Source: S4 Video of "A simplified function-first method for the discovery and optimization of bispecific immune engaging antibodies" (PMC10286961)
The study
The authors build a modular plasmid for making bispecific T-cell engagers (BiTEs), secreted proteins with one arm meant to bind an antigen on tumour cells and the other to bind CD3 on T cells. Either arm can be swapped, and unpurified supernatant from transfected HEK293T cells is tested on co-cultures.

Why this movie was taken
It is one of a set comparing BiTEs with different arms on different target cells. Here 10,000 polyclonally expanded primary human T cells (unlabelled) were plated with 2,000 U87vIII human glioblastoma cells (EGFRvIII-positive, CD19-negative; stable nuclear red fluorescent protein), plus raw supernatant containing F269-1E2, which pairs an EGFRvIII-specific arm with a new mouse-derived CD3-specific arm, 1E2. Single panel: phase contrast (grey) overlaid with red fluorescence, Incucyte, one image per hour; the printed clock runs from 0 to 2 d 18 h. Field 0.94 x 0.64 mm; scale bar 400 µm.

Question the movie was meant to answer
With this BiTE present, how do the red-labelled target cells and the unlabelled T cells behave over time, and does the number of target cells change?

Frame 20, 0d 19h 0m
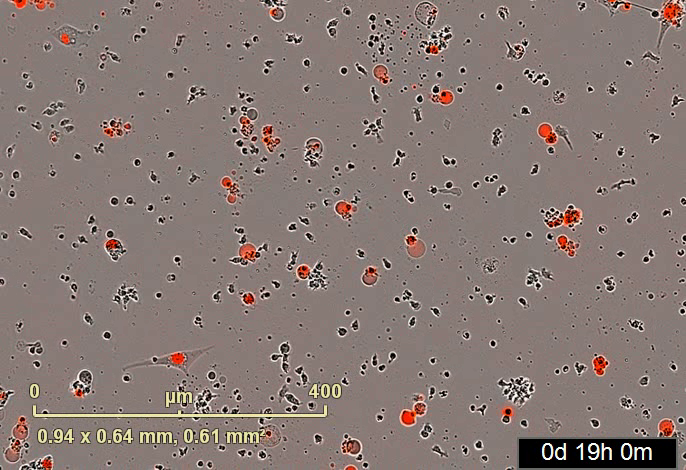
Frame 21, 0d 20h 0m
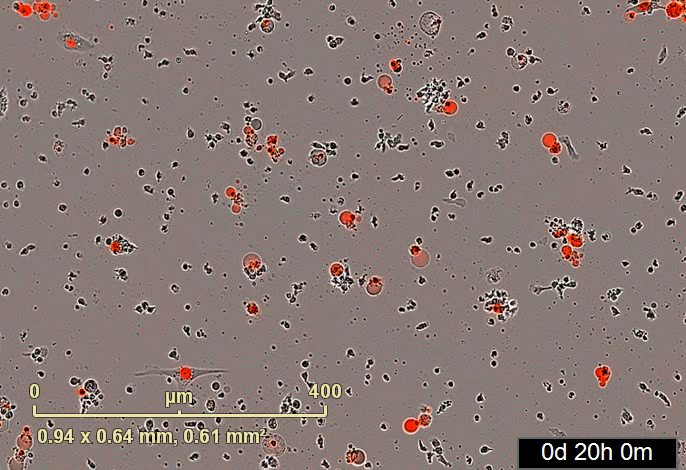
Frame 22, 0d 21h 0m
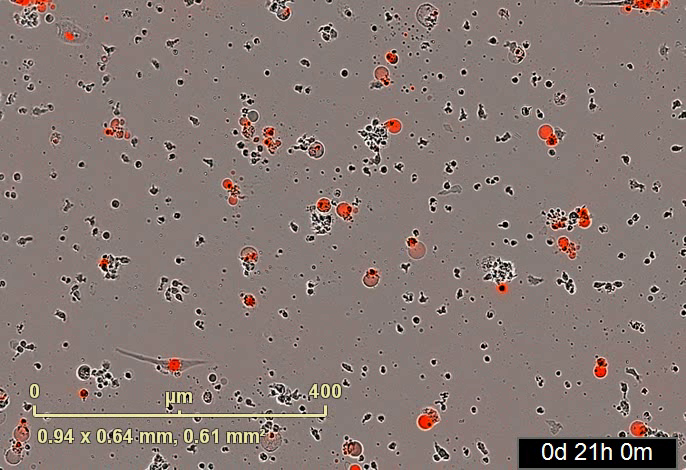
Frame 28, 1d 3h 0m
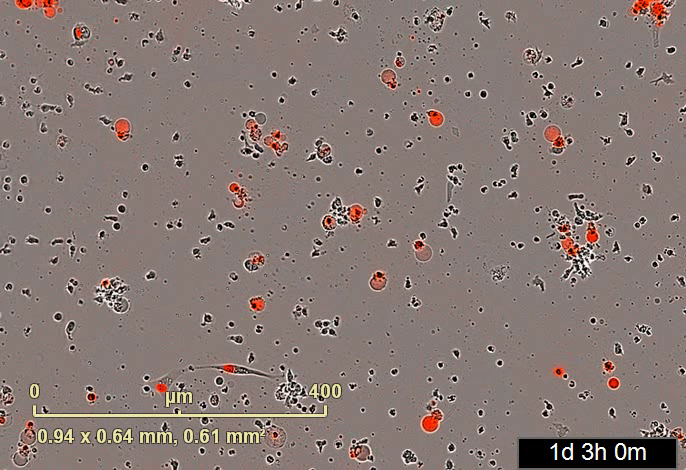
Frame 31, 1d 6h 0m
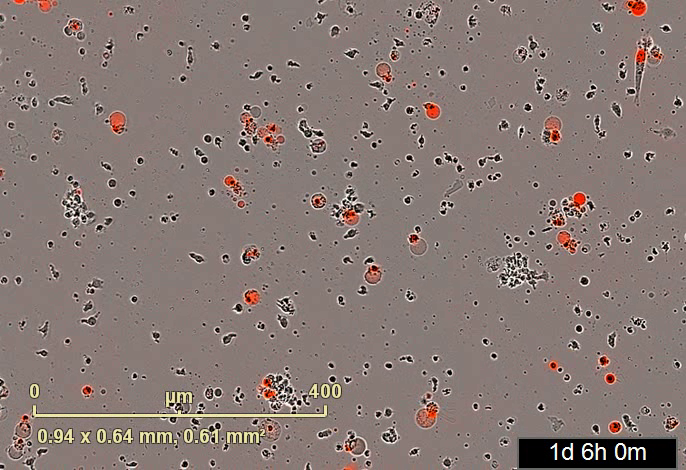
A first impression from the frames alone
T-cell clusters tow, swap and drop dead targets long after killing. Seen: compact T-cell groups move tens of micrometres or more per hour with red corpses at their edge, while unattached corpses nearby stay put. The cargo changes sides of the cluster, is released, and is replaced by another. Inference: collective traction with a reversible grip, perhaps from BiTE still bound to EGFRvIII or from general adhesion. The background predicts killing, not hours of corpse transport. The transport also changes how many red bodies lie in view, so it biases object counts.

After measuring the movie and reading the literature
T-cell clusters pick up and carry corpses
In this movie, roaming clumps of T cells picked up two dead tumour cells that had lain still for ten hours or more, carried them about 80 to 190 micrometres and dropped them, while most other corpses did not move; what holds the corpse is unknown.

The tests that would name the cause, removal of BiTE or blockade of antigen or integrin after killing, and imaging every minute, cannot be run on these files. The attempted count of T-cell clusters as a control failed. What follows is therefore about movement, not mechanism.

By the second day most glioblastoma cells are dead and T cells form roaming rosettes. Stage jitter reaches 22 µm in an hour but is a rigid shift and was removed. In two bodies a corpse then clearly rests, rides a rosette, and rests again. The first, a red remnant with a pale blister, stayed within 5 µm from frame 22 to 37, rode the rosette's edge from frame 38 to 51 while changing sides, and by frame 52 lay 190 µm away, where it stayed. The second rested to frame 36, moved 84 µm by frame 39 with a cluster that had just left another body, and rested again. A third body made jumps of 121-155 µm with a cluster, identity by exclusion. Four of four witness corpses stayed within 6 µm, and at least three of them were touched and left.

The rule is not absolute. Movement was seen in 28 of 63 object-hours where T-cell texture was highest, but also in 25 of 315 where it was low, and some of those shifts look real. Smaller T-cell groups, or loose attachment, may be enough. The first reader's statement that unattached corpses stay put holds for most, not all.

S3, with the other CD3 arm, shows one cluster carrying two red bodies over 100 µm, although its pooled difference is weaker. In S1 and S2, without killing, I saw no comparable rosettes, by unblinded viewing; one dead body in S2 stayed within 1.8 µm for 58 frames. Rosettes, corpses and active BiTE occur together, so the contrast does not single out BiTE.

Carriage by adhering T-cell clusters is the best account for the two secured bodies. Residual BiTE bridges, integrins and sticky debris all remain possible grips, and selectivity may only reflect how firmly a corpse sticks to the plastic.

The paper uses the movies to show killing and plots red signal. The nearest paper opened reports a "necrophilic phase" of individual CTLs on dead targets (PMC8410835); T-cell aggregation and detachment are known. What is left as new is the re-capture, carriage and release of resting corpses by a cluster, in two bodies: a modest new case of a known kind.

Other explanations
Stage jitter or drift: real (up to about 22 µm per hour) but removed; registered witnesses stay within 6 µm; <0.02.

Fluid flow or convection: X and Z are still for 10 h or more before contact and after release; <0.03 for X/Z. Not excluded for the small shifts of loose bodies away from clusters.

Exchange of different corpses between frames: about 0.03 for X (blister shape, vacated site) and Z (vacated site); about 0.15 for Y and the late fragment.

Live or dying target moving itself: <0.05 for X/Z (blistered, static); possible for Y near its start.

Prolonged killing contact never released: fits Y, not X or Z, which were taken after long rest; about 0.05 as the account for X/Z.

Single T cells or small groups, rather than rosettes: not needed for X or Z, but plausible for the other shifts.

Grip by BiTE/EGFRvIII (about 0.35) versus general adhesion (integrin, exposed lipid, DNA; about 0.6): cannot be told apart.

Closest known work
Nearest: PMC8410835 (opened by keyword). Individual CTLs go on engaging the dead cell body after target death, a "necrophilic phase". Same: T cells stay engaged with corpses. Left as new: re-capture of resting corpses (2 bodies) and their carriage and release by a multicellular cluster.

PMC7614748 (opened): TCR ectocytosis lets CTLs disengage. Same: release. Differs: no transport in the passages read.

PMC6143661 (opened): LFA-1/ICAM-1 T-cell aggregates. Same: clusters. Differs: no corpse cargo in the passages read.

PMC7669268 (opened): CTL swarming by chemokines; no cargo in the passages read.

PMC4011687 (opened): CTL kinematics; attachment until apoptosis, no dragging in the passages returned.

PMC8058417 (abstract only): flow-pulled beads map cell adhesiveness; not cell-carried corpses.

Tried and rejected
Results against or uninformative. (1) Cluster count as a control failed: texture scored S1 (7.4 clusters per frame) like S4 (7.5), because U87 cells and loose T-cell groups pass the threshold; I then relied on unblinded viewing. (2) The pooled screen is weaker in S3: 7 of 20 object-hours moved in the top tenth against 15 of 95 in the lower half, and the top-tenth median shift is only 1.3 px; Spearman 0.28 in S4, 0.20 in S3. (3) 25 of 315 low-texture object-hours moved in S4. (4) Cargo had no consistent trailing position, which gives no support to uropod-like towing; hourly sampling is too slow for a fair test. (5) Count bias: clusters carry bodies across the right edge (frames 43-46), and red area fell 4921 to 4388 px from frame 44 to 45, but object count stayed at 38 and the overall fall, 6236 px (frame 33) to 2803 px (frame 67), is larger. Bias was not separately tested. (6) S5 carriage was not tracked. Literature searches returned no title or abstract on T-cell clusters carrying corpses.

